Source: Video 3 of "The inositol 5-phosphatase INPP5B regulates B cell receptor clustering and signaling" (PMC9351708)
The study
The authors use chicken DT40 B cells in which both copies of INPP5B carry an auxin degron tag, so that adding auxin destroys the protein. They stimulate the B cell receptor with anti-IgM antibody, a stand-in for antigen, and ask what INPP5B, which can remove a phosphate from the membrane lipid PI(4,5)P2, does in the response.

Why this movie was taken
It is the control, treated with vehicle (water) instead of auxin, so INPP5B is still present; a companion movie shows auxin-treated cells. The cells stably express EGFP-Tubby, a fluorescent biosensor that binds PI(4,5)P2. Live TIRF microscopy (penetration depth 100 nm) shows only the part of the cell at or very near the anti-IgM-coated coverslip, imaged from about the time of landing. Single panel, pseudo-coloured; no colour key is shown, but blue is presumably low signal and red high. The printed clock runs from 00:00 to 06:12, apparently min:s. Scale bar 5 µm.

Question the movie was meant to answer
Where is PI(4,5)P2 in the contact area of a control B cell on an antigen-like surface, and does its amount or distribution change over time?

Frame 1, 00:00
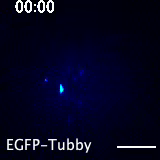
A B cell is just arriving on a surface that mimics antigen. Its B cell receptors will bind the immobilised anti-IgM. In B cells generally, this activates Lyn and Syk, and actin then drives the membrane to spread over the surface. PI(4,5)P2 in the inner leaflet sits at the centre of this response: PLCγ2 cleaves it to IP3 and diacylglycerol, PI3K phosphorylates it to PIP3, and it helps anchor and regulate cortical actin. INPP5B, still present in this control cell, can remove its 5-phosphate to leave PI4P. The experiment asks how PI(4,5)P2 is arranged, and whether it is lost, while this phosphatase can act.

For now the cell has barely made contact. EGFP-Tubby lights up one patch about 1 µm long, with a much smaller spot and a few very faint ones nearby, probably where microvilli or small membrane folds first reach the glass, though the frame cannot exclude a membrane fragment. The dark surroundings do not mean that the membrane lacks PI(4,5)P2, because most of it probably still lies beyond the ~100 nm TIRF depth. For the same reason, an early rise in Tubby signal could report membrane arriving at the glass rather than new PI(4,5)P2.

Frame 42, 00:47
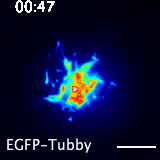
The B cell passes from probing with separate protrusions to pressing its membrane onto the anti-IgM. Until about 00:23, thin Tubby-positive contacts appear and lengthen in a roughly radial array with dark gaps between them, as expected if microvilli or narrow folds touch first. By 00:32 membrane has filled the gaps between several of these, and by 00:47 it has joined most into one contact about 7 µm across, with pointed arms along earlier protrusions. The first patch is absorbed too, so it was probably part of this cell rather than a fragment.

Receptor binding probably zips membrane down while receptor-driven actin assembly begins to push it outward, though neither is labelled. Tubby is strongest in the interior, partly over early contact sites, so PI(4,5)P2-bearing membrane is abundant there, but closer apposition or folding could also brighten it. No net loss is visible; arriving membrane could mask PLCγ2 or INPP5B activity.

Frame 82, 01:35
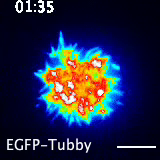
The B cell is now in full spreading, advancing over the anti-IgM on nearly all sides. Its contact grows from about 7 to 10-11 µm across and roughly triples in area, at about 1 µm²/s, swallowing most outlying contacts and filling the gaps between the early arms. The new margin is a low-Tubby fringe bearing many short radial spikes, probably actin-driven lamella and filopodia, as in other spreading B cells.

Behind this fringe, Tubby becomes patchy. Very bright patches, only specks at 00:47, are well established by 00:53 and enlarge to about 10 µm² in all near 01:20, then shrink to 6-7 µm² and break up by 01:35 while spreading continues. Most now lie toward the outer part of the interior, around a moderately bright centre. They may be PI(4,5)P2-rich domains, but folded or tightly apposed membrane would look similar. Their late shrinkage could reflect unfolding as the cell flattens, or local consumption by PLCγ2, PI3K or INPP5B. It is too small and local to show net depletion: PI(4,5)P2 signal remains high across the contact. The dim fringe may hold less PI(4,5)P2 or simply adhere less closely.

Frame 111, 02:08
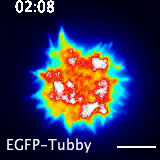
The B cell keeps spreading but more slowly, and newly laid membrane becomes richer in Tubby signal. Its contact gains 1-2 µm in width, about 0.8 µm² of area each second against 1.1 before. The intermediate-signal interior moves out into the former dim fringe, most clearly along the lower margin, leaving a narrower spiky rim. The fringe's dimness was therefore largely a passing state, probably ending as membrane settles closer to the anti-IgM, though PI(4,5)P2 delivery or synthesis could add to it.

The brightest patches largely hold their places. Neighbouring ones along the lower edge fuse into one large patch by about 01:52, while those on the left swell and shrink repeatedly. The shrinkage noted at 01:35 was thus reversible fluctuation, weakening it as evidence for local PI(4,5)P2 consumption. Because free PI(4,5)P2 diffuses at roughly 0.1-0.3 µm²/s in other cells [PMC9698391] and would spread over a micrometre within seconds, lasting patches suggest folded or tightly apposed membrane, or locally retained or resynthesised lipid. Tubby itself may add to them: in other cells the tubby domain gathers at contacts between the endoplasmic reticulum and plasma membrane that contain E-Syt3 [PMC10445746], though these patches look large for that. With INPP5B present, no net depletion is visible yet.

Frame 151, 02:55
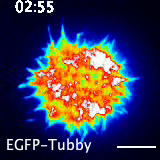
The B cell keeps spreading at about half the previous rate, roughly 0.4 µm²/s, and rounds out its contact. The Tubby-rich interior widens from about 10-11 to 12 µm, mainly by filling the upper-left notch and the dim right-hand fringe by about 02:39. Membrane probably settles onto anti-IgM between protrusions that already grip it, with actin pushing the edge. Fine filopodium-like spikes persist, and some on the left lengthen.

The PI(4,5)P2 signal shifts modestly outward. The upper-right patch enlarges along the margin, while the inner right patch breaks up by 02:24 and another appears nearer the edge, at the base of a spike. Small dimmer areas open in the centre, whose overall signal begins to slip slightly. This could reflect local consumption by PLCγ2, PI3K or INPP5B, or central membrane flattening or lifting.

Between about 02:47 and 02:55 the patches on all sides swell together, raising the brightest area from about 10 to 18 µm². The lower-right patch, which had shrunk, recovers in this burst. Independent folds would not be expected to grow in step, so membrane across the contact may have moved closer to the glass; a slight focus change is also possible, since the spikes sharpen too. The contact as a whole shows no obvious PI(4,5)P2 depletion.

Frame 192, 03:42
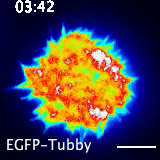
The B cell extends its contact in two bursts, using existing spikes as guides. On the left, Tubby-bearing membrane fills the space between long protrusions mainly by 03:27; along the upper margin a rounded front then engulfs spike bases by 03:42. The Tubby-rich interior reaches about 13-14 µm across. Actin-driven lamella probably advances between adhesive filopodia as receptors engage fresh anti-IgM.

The left patches merge into a narrow ridge by 03:11, which thickens, bends into thin streaks by 03:34 and largely disappears by 03:42. Its linear, mobile form favours a membrane fold over a stable lipid domain. Its loss is less telling, because the upper-right, right and lower-right patches shrink in the same 8-10 s, and the brightest area falls from about 18 to 8 µm². That synchrony points to a contact-wide change, such as a small shift in membrane height or focus, at least as much as to local unfolding or PI(4,5)P2 consumption. The patches also stand out strongly only while they exceed the top of the display range, so a small dimming can make them seem to vanish.

The central dim areas remain and the centre as a whole dims a little further. PI(4,5)P2 signal thus becomes more even, with fewer peaks, yet stays high across most of the contact. Since the patches have recovered before, this is not yet lasting depletion.

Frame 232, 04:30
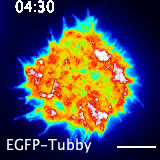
The B cell shifts from broad spreading to local exploration. Its Tubby-rich interior stays near 14 µm across, while the upper margin pushes a thin sheet about 1.5 µm outward between spikes, mostly by 04:14. This sheet is probably actin-driven lamella. It stays dim for tens of seconds and gains signal only in part by 04:30, consistent with membrane reaching fresh anti-IgM before settling closely. The neighbouring upper-right notch fills, and spikes lengthen at the lower left.

The bright left-hand structures return as small patches within about 3 s of 03:42, while patches elsewhere regrow at the same moment. Their loss was thus a brief, contact-wide flicker, neither lasting PI(4,5)P2 consumption nor permanent unfolding. Later changes are more individual: the upper-right chain grows by 03:50, then splits in two by 04:14, and the lower-right patch branches into streaks, which suggests continuing membrane remodelling. Dim spots in the centre and lower left hold their places and remain small; because free lipid should refill such areas within seconds, slightly lifted membrane is likelier than simple depletion. PI(4,5)P2 signal otherwise remains high while INPP5B is present.

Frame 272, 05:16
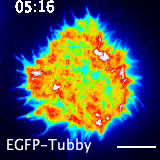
The B cell has nearly stopped enlarging its contact and is now reorganising it, with PI(4,5)P2 signal declining modestly, most in the centre. Small dim areas there enlarge from about 04:40, and together with the lower-left one grow from roughly 1 to 5-6 µm² by 05:16, making a patchy central zone several micrometres long. Net consumption by PLCγ2, PI3K or INPP5B becomes more plausible than when the dim spots were small and fixed, but the membrane could also be lifting there. The outer interior fades too, though less, so photobleaching may contribute; alone it would not favour the centre while parts of the margin brighten.

At that margin, the upper sheet dims briefly, then gains signal unevenly, most clearly by 05:16, consistent with membrane settling onto anti-IgM. The upper-left gap also fills partly, while fine filopodium-like spikes keep forming.

Between 04:30 and about 04:41 the bright patches shrink together to less than half their area. The lower-right one loses most of its area by about 04:47, the left ones disperse by 04:44, and the right-hand one shrinks, while the upper-right one largely persists. The out-of-focus haze rises at the same time, so a small change in focus or membrane height probably contributes. The left patches later regather, suggesting continued remodelling, but the lower-right and right-hand ones do not regain their former size, which a passing flicker would not explain. PI(4,5)P2 signal remains substantial overall, relatively stronger toward the periphery.

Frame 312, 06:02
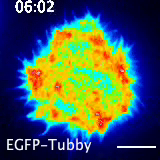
The B cell now holds its contact near its full size while PI(4,5)P2 signal in the centre falls further and then levels off. Until about 05:40 the central dim areas enlarge and partly join into a broken band several micrometres long, a separate dim zone near the lower-left margin widens, and together they double to 11-12 µm². The outer interior loses only about half as much. After 05:40 the dim area and central signal hold roughly steady. The centre's greater loss strengthens the case for PLCγ2, PI3K or INPP5B outpacing resynthesis, with the later plateau fitting a new balance, but the central membrane could also have lifted and stayed so, and this control alone cannot single out INPP5B.

The brightest left and upper-right patches fluctuate until about 05:47, then both fade sharply by 05:54. Separate folds flattening together seems less likely than a contact-wide change. Yet the centre does not dim in those seconds, so this is not a general loss of PI(4,5)P2 signal; a slight focus shift, which would mainly blunt the peaks, is possible, as the spikes look softer and haze rises. Photobleaching may contribute to the slower decline.

Along the upper-left margin a thin low-signal sheet fills in between spikes, probably residual actin-driven lamella, while the upper sheet loses some of its recent gain. PI(4,5)P2 signal remains substantial, relatively highest toward the periphery.

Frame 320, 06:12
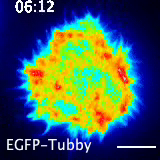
The B cell ends the movie in a steady state: its edge barely moves in these ten seconds, while the membrane inside keeps remodelling. The right-hand patch dims slightly, then condenses by 06:12 into a bright ridge about 2 µm long along the margin. Meanwhile the upper-right patch fades and the lower part of the left one shrinks. Such opposite local changes fit folds re-forming and flattening better than a uniform change in PI(4,5)P2 or focus.

The central dim band shifts in detail but persists, and the lower-left dim zone becomes more continuous by 06:08 and stays so. Neither shows a clear further decline, perhaps because PI(4,5)P2 consumption and resupply are nearly balanced, or because the membrane there remains slightly lifted.

Overall, this control cell gains PI(4,5)P2 signal while spreading, then loses some, mainly centrally, leaving its strongest patches peripheral. Attributing that loss to INPP5B requires comparison with auxin-treated cells.

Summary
A B cell reads surface-bound antigen by pressing its membrane onto it. Receptor signalling and actin probably drive spreading, while PI(4,5)P2 in that membrane serves as PLCγ2 and PI3K substrate, actin regulator and INPP5B target. At 00:00 this control cell shows only one small Tubby-positive contact. Radial protrusions touch down by 00:23 and fuse into a contact about 7 µm across by 00:47. The contact spreads to 10-11 µm by 01:35, with very bright patches inside a dim, spiky fringe. Membrane fills in between spikes, ever more slowly, until the Tubby-rich interior reaches 13-14 µm near 03:42. Thereafter the cell mainly extends a thin upper sheet and remodels its interior. Patches move, split and re-form, more like folds than stable lipid domains, but they also swell and fade together. The centre dims slightly from about 02:30, faster from 04:40 to 05:40, then levels off; most bright patches have gone by 05:54. At 06:12 the edge is nearly still and signal remains substantial, with its strongest patches peripheral.

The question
Partly. PI(4,5)P2 signal occupies the whole contact of this control cell. It is patchy and strong in the interior at 01:35, more even at 03:42, and relatively low in the centre with its strongest patches toward the margin at 05:16 and 06:12; the outermost rim stays dim throughout. Signal across the contact rises during spreading, largely as membrane arrives. In membrane already laid down it falls modestly, slowly from about 02:30 and faster from 04:40, about twice as much in the centre as farther out, and then holds from 05:40. The distribution over time is therefore clear, but the amount of lipid is not: without a general membrane marker, membrane distance, folding, focus and bleaching remain mixed with true PI(4,5)P2 loss. In the companion auxin-treated cell the signal stays nearly level from 02:55 to 06:12, in a contact only about a third as large. That direction would fit INPP5B promoting the loss, but one cell of each kind cannot show it.

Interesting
1. The centre dims most as spreading is ending (04:40-05:40), its low-signal area growing from about 2 to 12 µm² with the lower-left zone. PI(4,5)P2 consumption may overtake resupply, or the membrane may lift. In cytotoxic T cells, Tubby signal and F-actin leave the synapse together about 2 min after contact [PMC6162341]; in the companion actin movie of control B cells, interior F-actin signal also falls between about 02:30 and 05:40. I am fairly sure of the pattern, unsure of the cause. Ratio Tubby to a membrane dye, image it with F-actin, map membrane height, and inhibit PLCγ2 or PI3K or degrade INPP5B.

2. Bright patches become ridges and streaks, vanish and return (03:11-04:30), yet patches on opposite sides swell or fade in step (02:47-02:55, 03:33-03:42, 04:30-04:41, 05:47-05:54). Folds are the likeliest structure, with moderate confidence; shared changes in membrane height or focus probably modulate them. Tubby may also gather at contacts with the endoplasmic reticulum, as in other cells [PMC10445746]. A second membrane marker, a different PI(4,5)P2 probe, an endoplasmic reticulum marker and electron microscopy would separate these.

3. New membrane stays dim for tens of seconds before gaining signal (upper sheet, 04:14 onward, clearly brighter by 05:16). Lamella may advance before adhering closely, or PI(4,5)P2 may arrive late. The delay is fairly clear, its cause uncertain. Image Tubby with a membrane marker, F-actin and B cell receptor, adding interference reflection to measure apposition.

